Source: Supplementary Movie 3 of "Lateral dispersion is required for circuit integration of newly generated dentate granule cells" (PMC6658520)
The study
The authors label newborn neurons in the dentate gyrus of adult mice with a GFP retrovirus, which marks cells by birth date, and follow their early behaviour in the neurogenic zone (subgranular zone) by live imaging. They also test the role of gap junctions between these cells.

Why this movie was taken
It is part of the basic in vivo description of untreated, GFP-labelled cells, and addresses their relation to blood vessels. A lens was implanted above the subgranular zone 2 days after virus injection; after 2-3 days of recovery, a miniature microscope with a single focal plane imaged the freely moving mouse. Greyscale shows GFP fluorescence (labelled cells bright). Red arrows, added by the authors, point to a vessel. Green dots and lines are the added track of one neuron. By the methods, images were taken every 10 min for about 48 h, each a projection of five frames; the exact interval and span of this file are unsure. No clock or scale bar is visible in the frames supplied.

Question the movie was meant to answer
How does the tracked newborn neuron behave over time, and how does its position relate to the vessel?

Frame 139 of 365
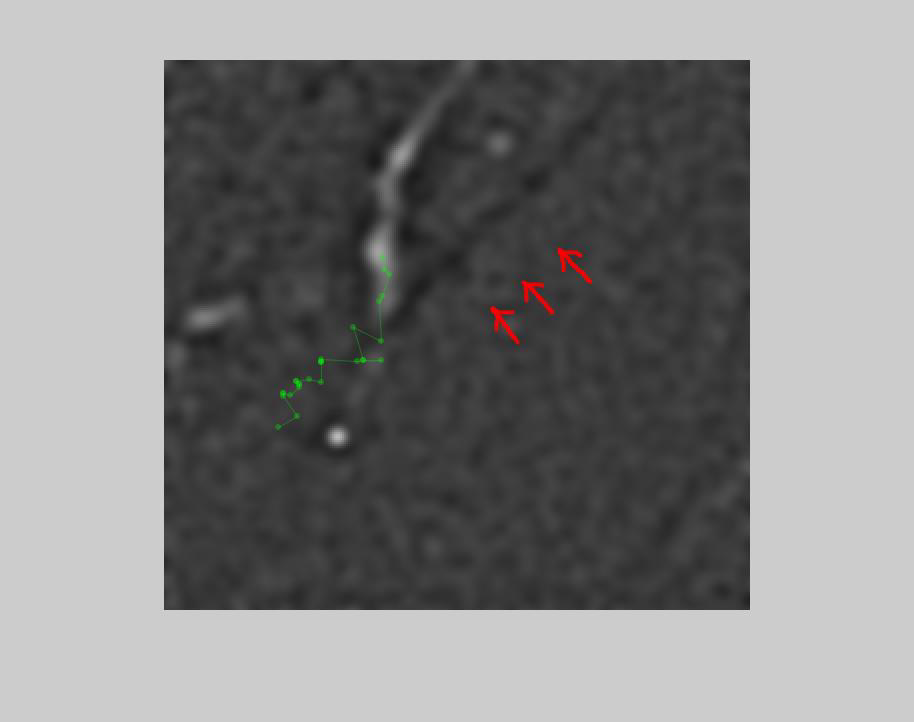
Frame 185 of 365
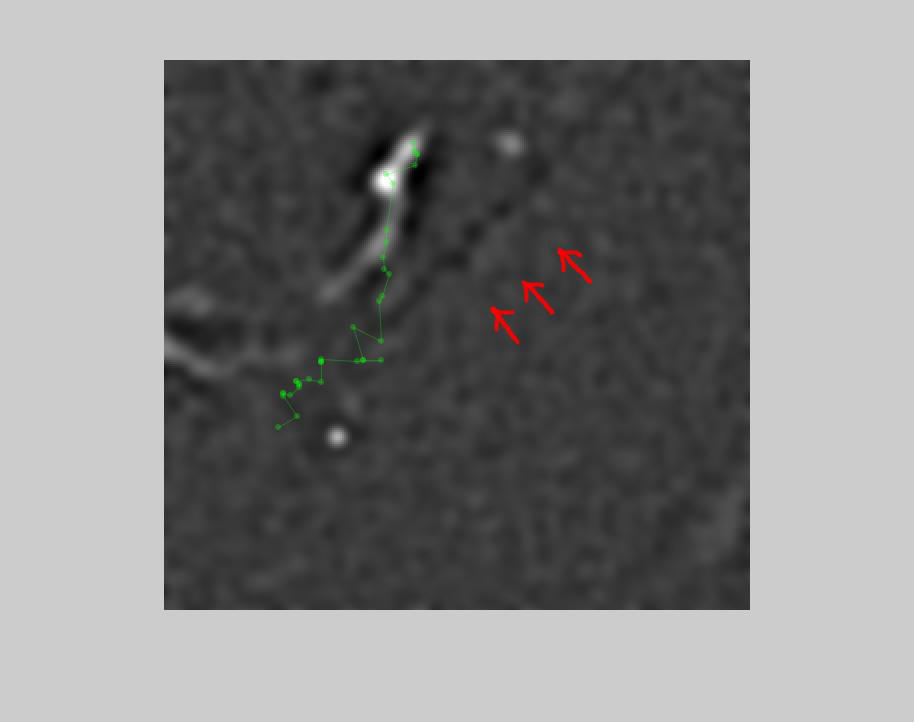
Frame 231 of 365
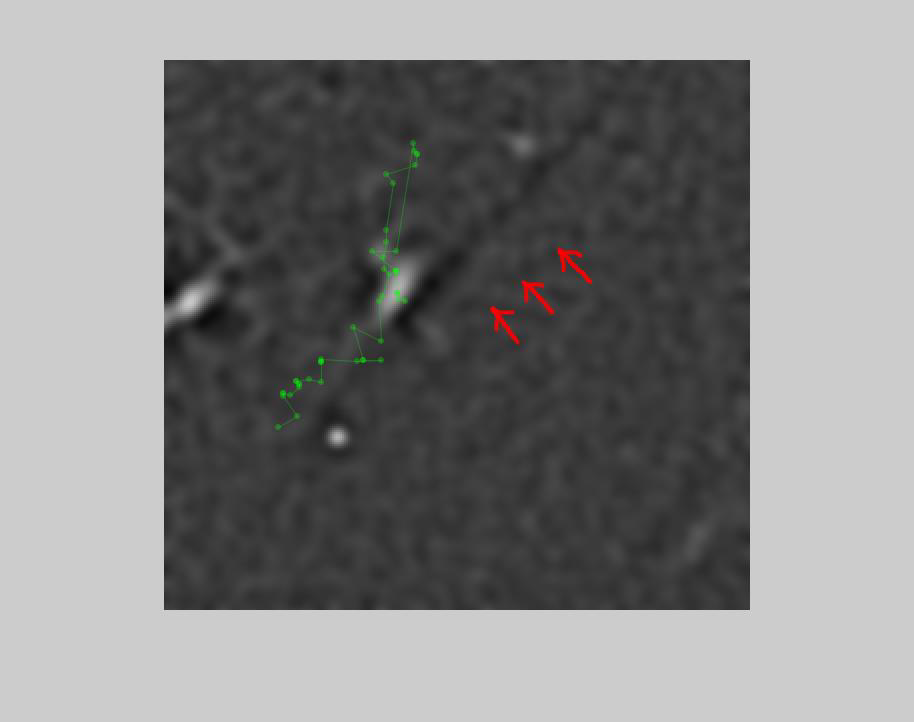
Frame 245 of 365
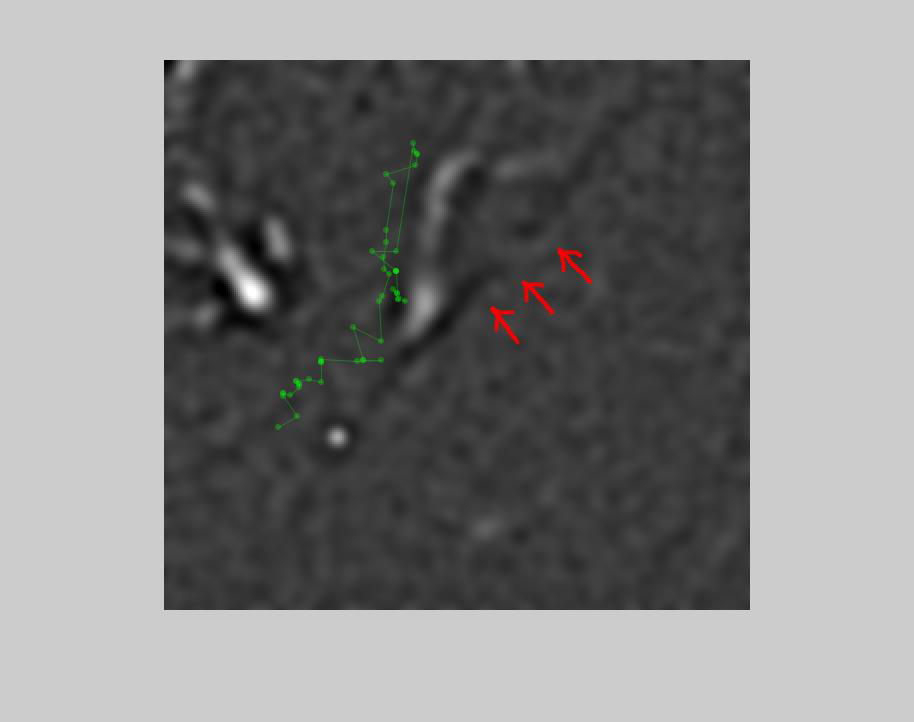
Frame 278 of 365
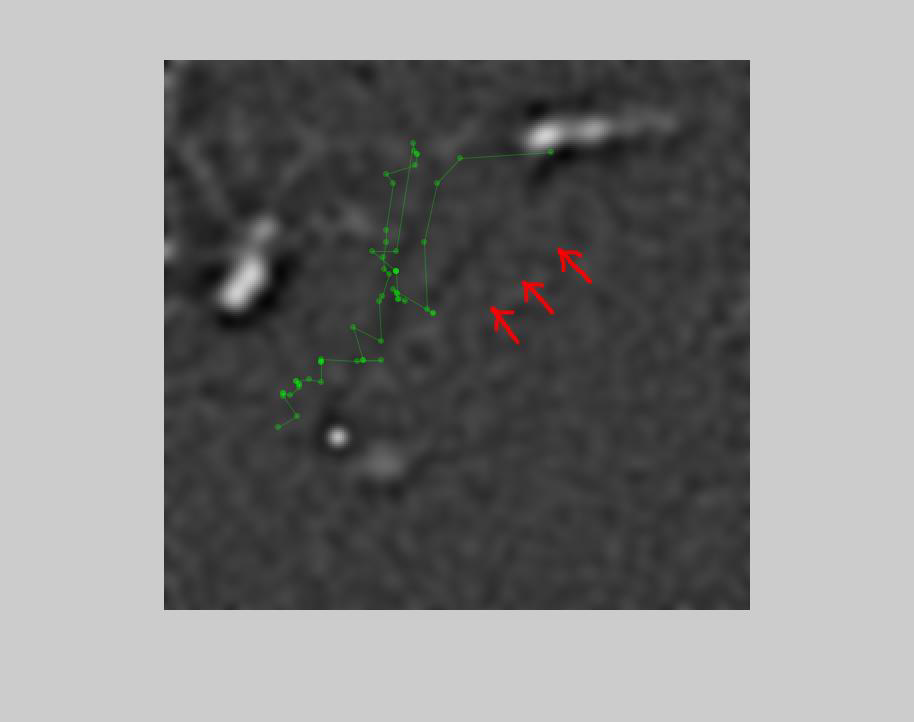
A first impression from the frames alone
The neuron may leave a thin vessel-side remnant that later becomes the branch it returns into. Seen: after the soma moves off (146-157), a faint GFP streak remains beside the vessel at the departure point and is barely visible at 167-185. At 188-209 a clear short vessel-side rod lies in almost the same place, and by 219-231 the body merges into it and becomes a spindle along the vessel. Inference: the 'second process' of the fork may be an anchored trailing remnant rather than a new branch, acting as a tether that biases the return. The rod is separated from the round body by a dark gap at 198-209, so it could instead be a second, vessel-hugging cell. Retained trailing processes and adhesion-dependent rear release are known in migrating neurons; their use as a return anchor to a vessel is a guess here.

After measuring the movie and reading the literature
Neuron's body returns to a leftover vessel-side streak
In one newborn hippocampal neuron, a faint fluorescent piece stayed beside a small blood vessel while the cell body moved away, and the returning body later merged with it; whether the piece was attached to the cell, or pulled it back, is not shown.

The claim needs three things: a remnant that persists, a physical link to the cell, and an effect on the return. In this one excursion of one cell, the first is supported, the second came out unproven, and the third is untested and sits badly with the order of events.

Persistence. As the body leaves the vessel (139-149), a small bright spot stays at its rear. After registration on the vessel, it exceeded control boxes in 75 of 75 frames from 141 to 215. In its dimmest period, 161-185, it averaged about 18.7, against at most 7.7 for same-side controls. Without registration those frames overlap controls, one registered bin is barely above them, and noise below the vessel once reached 15.3. The complete disappearance named as refutation was not found, but persistence depends on an imperfect registration.

Link. A beaded trail lies between spot and soma at 147-183, but the gap drops to background, the drawn track follows nearly the same route, and the weakest bins resemble frames after the cell had gone. Continuity is not shown. At 205-222 the round body and the rod become one spindle. The summed signal is conserved, which fits translocation into a process but equally a body sliding over a separate object. By 261 the body has moved off again with no clear rod behind it, which speaks against a stationary second cell. I give the cell's own retained process about 62%, a second cell 22%, loss and regrowth 13%.

Effect. Just before the return (181-185) a different process points to the lower left, and at 186-192 the body follows it while the rod lies separate. So 0 of 1 returns began along the rod; it took up the body only later. A pull is untested, and I give it about 8%. A one-step soma jump at 185-186 may also hide an uneven time interval.

Elsewhere. None of the 4 other movies shows a remnant with re-entry, and none marks a vessel; one cell in Movie 1 keeps a long trailing process. The source reports a couple of vessel-wrapping cells among 11, with 'wrapping and releasing and wrapping' in the review file. What is left as new is only the remnant and the body's merging with it. Reviews describe vessel scaffolds and trailing-process retraction. Figures 2-4 and most supplementary pages remain unopened because no calls were left. A membrane label, vessel dye and volume imaging would settle the link.

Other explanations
1. A second, dim vessel-hugging GFP cell, first hidden under the tracked cell: about 22%. For: dark gap at 156-183 and 186-192; overlap would also conserve the summed signal. Against: it first appears at the tracked cell's rear; no clear rod is left at the vessel when the body leaves at 261. The later fixed-place controls are not a strict test, as the vessel had shifted.
2. The first remnant faded and a new process grew into the same place: about 13%. For: dimmest at 164-170, where unregistered controls overlap it. Against: found in all registered frames.
3. Shed cytoplasm or debris: about 2%. For: the separation. Against: lies in line with a trail.
4. Noise, filter halo or track residue: about 1% for the spot, which lies right of the track (about x 236-250 against 223-225); a serious concern for the link to the soma.
5. Focus change as the cause of the dimming is compatible with 1 or the best reading and cannot be excluded; the soma stays bright.

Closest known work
Nearest: PMC6658520 (source, opened). Same cell, same wrap-release-wrap and back-and-forth movement. What is left as new: a vessel-side GFP remnant during the release, with which the returning body merges.
PMC7838331 (review, passages read): long leading and short trailing process, nucleokinesis followed by retraction of the trailing process, vessels as scaffold, beta1-integrin. Differs: largely olfactory stream; process normally retracts.
PMC8583928 (review, passages read): vessel-guided neuroblasts in the olfactory region; no passage on trailing process as anchor.
PMC12563554 (passages read): vessel-guided olfactory neurons; no trailing-process passage.
PMC3236753 (opened, no matching passage): abstract only, multidirectional interneuron migration.
Sun et al. 2015, cited by the source, was searched for but not found and not opened. Process re-use during reversal in other migrating neurons is background knowledge; no opened paper tested it, so the literature check is incomplete.

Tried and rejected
Minimax saddle test for connection: came out against continuity through most of 147-183. Straight-path test: excess, but confounded by the track, with weakest bins inside the late-frame range. Unregistered ROI: weak interval overlaps controls. Summed signal: conserved, but cannot tell translocation from overlap, so it is no longer used as evidence for one cell. First kymograph: jittery, supportive only. Landmark-spot registration: clipped. Repeated frames: none. The fixed round dot never moves, probably a sensor or optical spot, so not used for drift. Tests that could not be run: membrane label, vessel dye, volume imaging, integrin block. No physical size or time is given, since the movie has no scale bar or clock.

